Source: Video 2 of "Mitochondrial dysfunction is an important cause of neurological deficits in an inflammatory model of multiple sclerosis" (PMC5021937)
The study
The authors use confocal microscopy in living, anaesthetised mice to image the exposed spinal cord. They compare axonal mitochondria in naïve mice, adjuvant-only controls and mice at different stages of experimental autoimmune encephalomyelitis (EAE).

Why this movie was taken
It belongs to the mitochondrial trafficking experiments in dorsal column axons. The supplement describes parts (a) and (b); this single-panel file is probably part (a), a naïve mouse, but no label in the frames confirms the condition. The mice carry Thy1-CFP/COX8A, which marks mitochondria of neurons only, in about 40–60% of axons (cyan/blue). Red is TMRM, a dye applied to the cord that accumulates in mitochondria according to membrane potential, so it reports polarised mitochondria, including those of cells and axons without CFP. There are 80 frames, about 1 s apart; the printed clock runs from 0 to 79 s. No scale is given.

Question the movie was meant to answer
Do mitochondria in dorsal column axons change position during the recording, and if so which ones, how many and in which directions?

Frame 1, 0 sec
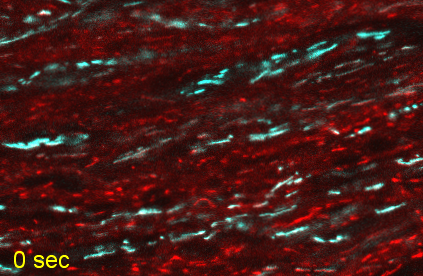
Dorsal column axons carry sensory signals along the spinal cord, and their mitochondria supply the ATP for ion pumping and transport, and also buffer calcium. From other work, most axonal mitochondria are docked at any moment, while a minority travel on microtubules, kinesin-1 pulling them away from the cell body and dynein back toward it. The recording asks what fraction moves here, and which way; one frame cannot show that.

The axons run roughly parallel, and their CFP-marked mitochondria lie along them as mostly slender rods, separated by gaps through which a mobile one could be followed. A few, such as a beaded row in one axon, are short and round, a shape that could reflect small size, fission or a rod cut by the optical plane.

Many CFP mitochondria also hold TMRM, so they are polarised and probably respiring. Others, notably the brightest clusters in one upper bundle, show little TMRM; they may be depolarised, but uneven dye penetration or strong CFP masking a weak TMRM signal could explain this too. The numerous TMRM-only mitochondria belong to CFP-negative axons or to glia. Overall, the tissue looks energised, with no widespread swelling or fragmentation, which fits a healthy cord but does not prove it is naïve.

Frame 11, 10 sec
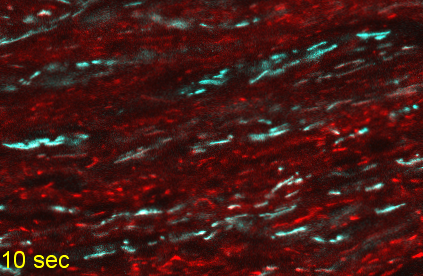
Most axonal mitochondria stay docked over these 10 seconds, but one axon has active transport, all of it heading away from the beaded row. At 2 to 3 s a faint CFP mitochondrion leaves the last bead and crosses the gap to a bright, docked rod. From about 5 s small CFP and TMRM-positive pieces emerge on the rod's far side and advance at roughly a third to half of the rod's length per second, slowing by 10 s. A tiny speck runs ahead of them from about 7 s. Neighbouring mitochondria hold position, so tissue drift cannot explain this.

Motors on microtubules are the likely cause, but without knowing where the cell body lies, kinesin and dynein cannot be told apart. The arrival from the row favours cargo travelling past the rod; pieces that were already bunched beside it, or split from it, remain possible. In another, CFP-negative profile, a piece slides off a TMRM-only mitochondrion at 6 to 9 s and is then lost, so unlabelled axons or glia may also move mitochondria.

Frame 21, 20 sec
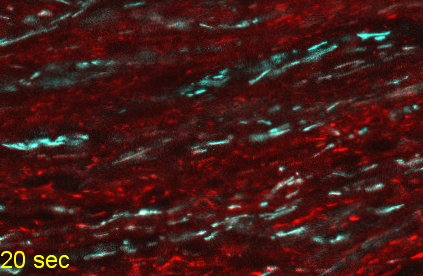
One axon keeps carrying mitochondria away from the beaded row, while nearly all others stay docked. The pieces that advanced past the bright rod in the first ten seconds come to rest by about 12 s, a little beyond it, and the tiny speck ahead of them fades at about 13 s. A second cargo leaves the rod's far side at about 13 to 14 s, forms a nearly continuous streak with the resting piece at 15 to 17 s, and passes it at about 18 to 20 s. By 20 s the moving cargo and the resting piece overlap as one long shape, with a gap behind it. The cargo holds both CFP and TMRM, so it is polarised.

The rod and a small piece next to it stay put, so this axon holds docked, paused and running mitochondria together. Because the rod has not clearly shortened further, passage or release from a bunch seems likelier than fission. Docked mitochondria are probably held by anchors such as syntaphilin, known from other work (PMC6751374), while motors pull the mobile ones past them. Brightness changes elsewhere look like slight focus shifts.

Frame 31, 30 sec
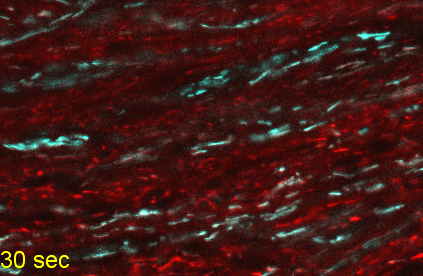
One axon is still running mitochondria along the same track, while nearly all its neighbours stay docked. The cargo beyond the rod keeps heading away from the beaded row at about 4 to 5 rod lengths in ten seconds. By 22 s it has separated from the paused piece, which stays behind. Its CFP and TMRM signal shrinks at about 25 to 27 s, and it meets a bright, round, stationary mitochondrion at 28 s. At 29 s the two overlap, and by 30 s a short tail of CFP shows on the far side. The cargo is therefore probably passing the round mitochondrion rather than fusing with it. The earlier dimming is probably a dip out of focus rather than depolarisation, since CFP fades too.

Behind it, the small mitochondrion docked beside the rod starts to move at about 23 s and creeps toward the paused piece, so the docked state can be reversed within seconds. A fainter speck follows the main cargo at about 24 to 30 s. Sustained one-way travel fits motor-driven transport rather than jitter.

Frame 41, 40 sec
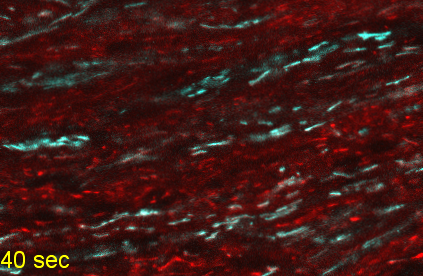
Transport remains the exception, but it now appears in several axons and in both directions. In the busy axon, the earlier cargo emerges beyond the round mitochondrion at 30 to 33 s and then fades, so it passed rather than fused. Behind it, the piece that has been paused since about 12 s is joined at about 35 s by the small mitochondrion from beside the rod. Both then slide on obliquely toward the dense CFP cluster. This restart suggests re-engaged motors; what released them is not visible, and the second arrival may be coincidence.

In another axon, a CFP speck leaves the tip of a docked rod and moves away at 31 to 33 s, opposite to the busy axon's traffic. As it goes, an elongated CFP mitochondrion comes in along the same line and reaches that tip at about 37 to 38 s. If this is one axon, its microtubules carry cargo both ways. In the upper bundle, a small CFP mitochondrion also crosses the gap between two clusters in the opposite direction at about 30 to 36 s. TMRM shows no general loss, so the tissue remains polarised.

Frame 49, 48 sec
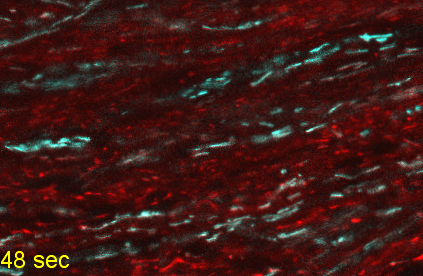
The mitochondria that had restarted keep travelling obliquely toward the dense CFP cluster and its round neighbour, while those around them remain docked. At 41 s the signal resolves into a leading and a trailing piece, and by 43 s it has advanced several of its own lengths. From 44 s the leading piece is clearly ahead and both slow down; the trailing one then closes the gap, and at 48 s they form a single short streak, short of the round mitochondrion. Fast then slow progress suggests motor-driven runs broken by brief pauses, with two mitochondria sharing one track. TMRM marks both, so they are polarised.

In the upper bundle, the small CFP mitochondrion heading the other way can be followed along the edge of docked rods, though it is often hard to separate from them. At 48 s the tissue shifts slightly as a whole, which is not transport. TMRM persists widely, arguing against general depolarisation.

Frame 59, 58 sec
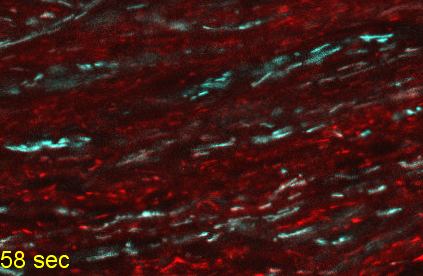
The mobile mitochondrion in the busy axon continues its run over this interval, while nearly all others stay docked. It travels as a short CFP and TMRM-positive streak, touches the round mitochondrion at about 54 to 55 s and then overlaps it, as the earlier cargo did. Between about 51 and 57 s a tiny CFP speck follows along the same route, far behind it. Because both are visible at once, the speck is a second mitochondrion on the same track, not the first one re-entering the focal plane. Next to the start of this route, the bunch of round mitochondria brightens and changes shape from about 55 s, with one TMRM-positive member, so some of its members may be moving too.

In a narrow axon far from these, a small CFP mitochondrion starts to slide along docked rods at about 57 s. The runner in the upper bundle continues the opposite way, faintly. Most other changes are slow, in-place gains or losses of CFP signal that fit a gradual focus shift. TMRM remains widespread, so the rarity of movement does not reflect a general energy collapse.

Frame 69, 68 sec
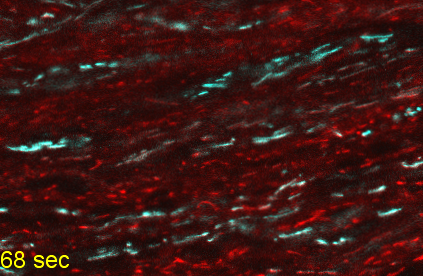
Docked mitochondria still dominate, but the busy axon carries several small cargoes in turn. At about 59 to 62 s a CFP tail emerges beyond the round mitochondrion by the dense cluster, so the cargo that reached it has passed. At 61 to 62 s a new small CFP mitochondrion leaves the far side of the docked, short, bright rod. It lies beside the slanted mitochondrion at 63 s, is further along at 65 s, and is almost lost by 68 s; these positions form one steady run. At about 66 s another speck crosses from the bunch of round CFP mitochondria to the rod and overlaps it by 67 to 68 s; overlap is not evidence of fusion. All head away from the bunch.

The bunch itself changes arrangement almost every second, which suggests that some members are jostling or leaving, with focus change adding to the effect. In a narrow axon elsewhere, a small CFP mitochondrion slides along docked rods in the same general direction. The upper-bundle runner emerges from the clusters, still going the opposite way. TMRM stays widespread, so scarce movement cannot be attributed to general depolarisation.

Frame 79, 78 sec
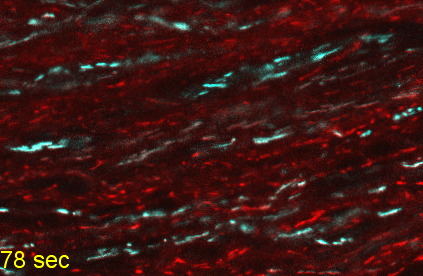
One axon is transporting another mitochondrion away from the bunch of round CFP mitochondria, while nearly everything else stays docked. At 69 to 70 s a slender CFP piece projects from the far side of the short, bright, docked rod. By 72 s a gap separates them, and the piece moves on past the slanted mitochondrion at roughly half its own length per second. It dims from 77 s but a faint trace is still advancing at 78 s. The rod stays in place. Because a speck reached it just before, cargo catching up, overlapping and continuing is favoured, though fission is not excluded. At 76 to 77 s a further speck crosses from the bunch toward the rod.

The bunch spreads into a beaded row by about 73 s. Its end beads hold position while the middle ones rearrange, so it is not simply a fixed row coming into focus. Elsewhere, a piece leaves the far end of another docked rod at about 75 to 78 s, and the narrow axon's CFP mitochondrion keeps sliding; both go the same general way. The upper-bundle runner is lost at about 74 s. TMRM remains widespread; without axon polarity, anterograde and retrograde runs cannot be assigned.

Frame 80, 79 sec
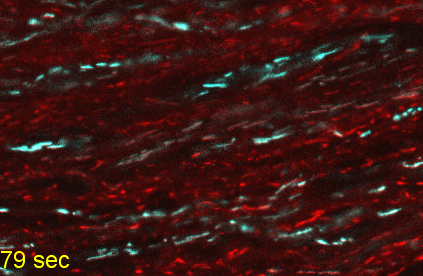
The docked mitochondria hold their positions through the final second. The mitochondrion that ran past the slanted one persists as a dim trace, slightly further along, so it is probably leaving the optical plane rather than stopping. The small CFP mitochondrion in the narrow axon is also still near the end of its run. The round CFP mitochondria keep their order, as do the short rod and the slanted one, and their slight changes in brightness are no larger than the usual flicker. TMRM persists in the same mitochondria, so nothing suggests a sudden loss of membrane potential.

One second is too short to show that a mitochondrion is permanently anchored, but most of these have stayed put for much of the recording. That fits a largely stationary pool supplying ATP locally, with a few small mitochondria moved by motors. Slow movers, and runs outside the optical plane, would be missed, so the mobile fraction seen here is probably a minimum.

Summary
Dorsal column axons keep most of their mitochondria docked, probably on anchors, where they supply ATP locally, while microtubule motors move a small remainder. That division holds throughout. Most of the movement seen is in one busy axon, where small CFP-marked mitochondria repeatedly leave a row of round ones, cross to a docked rod and emerge beyond it. The first pieces stop by about 12 s; a second cargo overtakes them, reaches a round docked mitochondrion at 28 s and emerges beyond it at 30 to 33 s. The paused piece is joined by another at about 35 s, moves on, reaches the same round mitochondrion at about 55 s and emerges at about 60 s. Further runs follow at 51–57, 61–68 and 66–79 s. Other axons also carry cargo, some in the opposite direction. TMRM fades only slightly overall, so mitochondria remain broadly polarised.

Many rods that blur at 20–48 s sharpen again by 62–68 s, so the focal plane shifted and came back, and brightness changes alone are not transport.

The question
Yes. Among roughly 120 separable CFP-marked mitochondria or clusters, only small or slender ones travel. The busy axon shows at least six runs, all away from the round row, at about 0.2 to 0.5 of a docked rod's length per second. A narrow axon carries one CFP mitochondrion the same way at about 57–79 s. A small CFP mitochondrion in the upper bundle goes the opposite way from about 22 to 74 s, crossing more than a third of the field. Near another docked rod, a speck moves out at 31–33 s, an elongated mitochondrion comes in at 33–38 s and a piece leaves the far end at 75–78 s, so movement along one line goes both ways. A few mainly TMRM-marked mitochondria also move, in both directions, but are weaker. The movie shows clearly that movement is rare and bidirectional across the field. It gives only a minimum number, because focus shifts hide cargo. Anterograde and retrograde cannot be assigned without axon polarity.

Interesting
First, traffic recurs along one route, past docked mitochondria that do not block it, and a mitochondrion can pause there for over 20 s and then resume. That axon may have higher transport demand, or simply lie better in the plane. Confidence in the recurrence and the pausing is high; the reason is unknown. In peripheral nerve, impulse activity increases mitochondrial transport (PMC3876979), so imaging with recorded or silenced activity would test demand, and volumetric imaging would test the plane.

Second, CFP clusters in the upper bundle hold less than half the TMRM excess of the lower axons throughout. They could be less polarised, but poor dye access or CFP masking is equally plausible, so confidence in a biological cause is low. Single-channel ratios, before and after an uncoupler, would separate these.

Third, the round row feeding the busy axon rearranges at about 55–73 s while its end beads stay put. It may be a staging site where short mitochondria stop and restart, or several overlapping mitochondria seen through a changing plane. Confidence in the rearrangement is moderate. Fast z-stacks would show which members move, and blocking Drp1 would test whether fission supplies them.

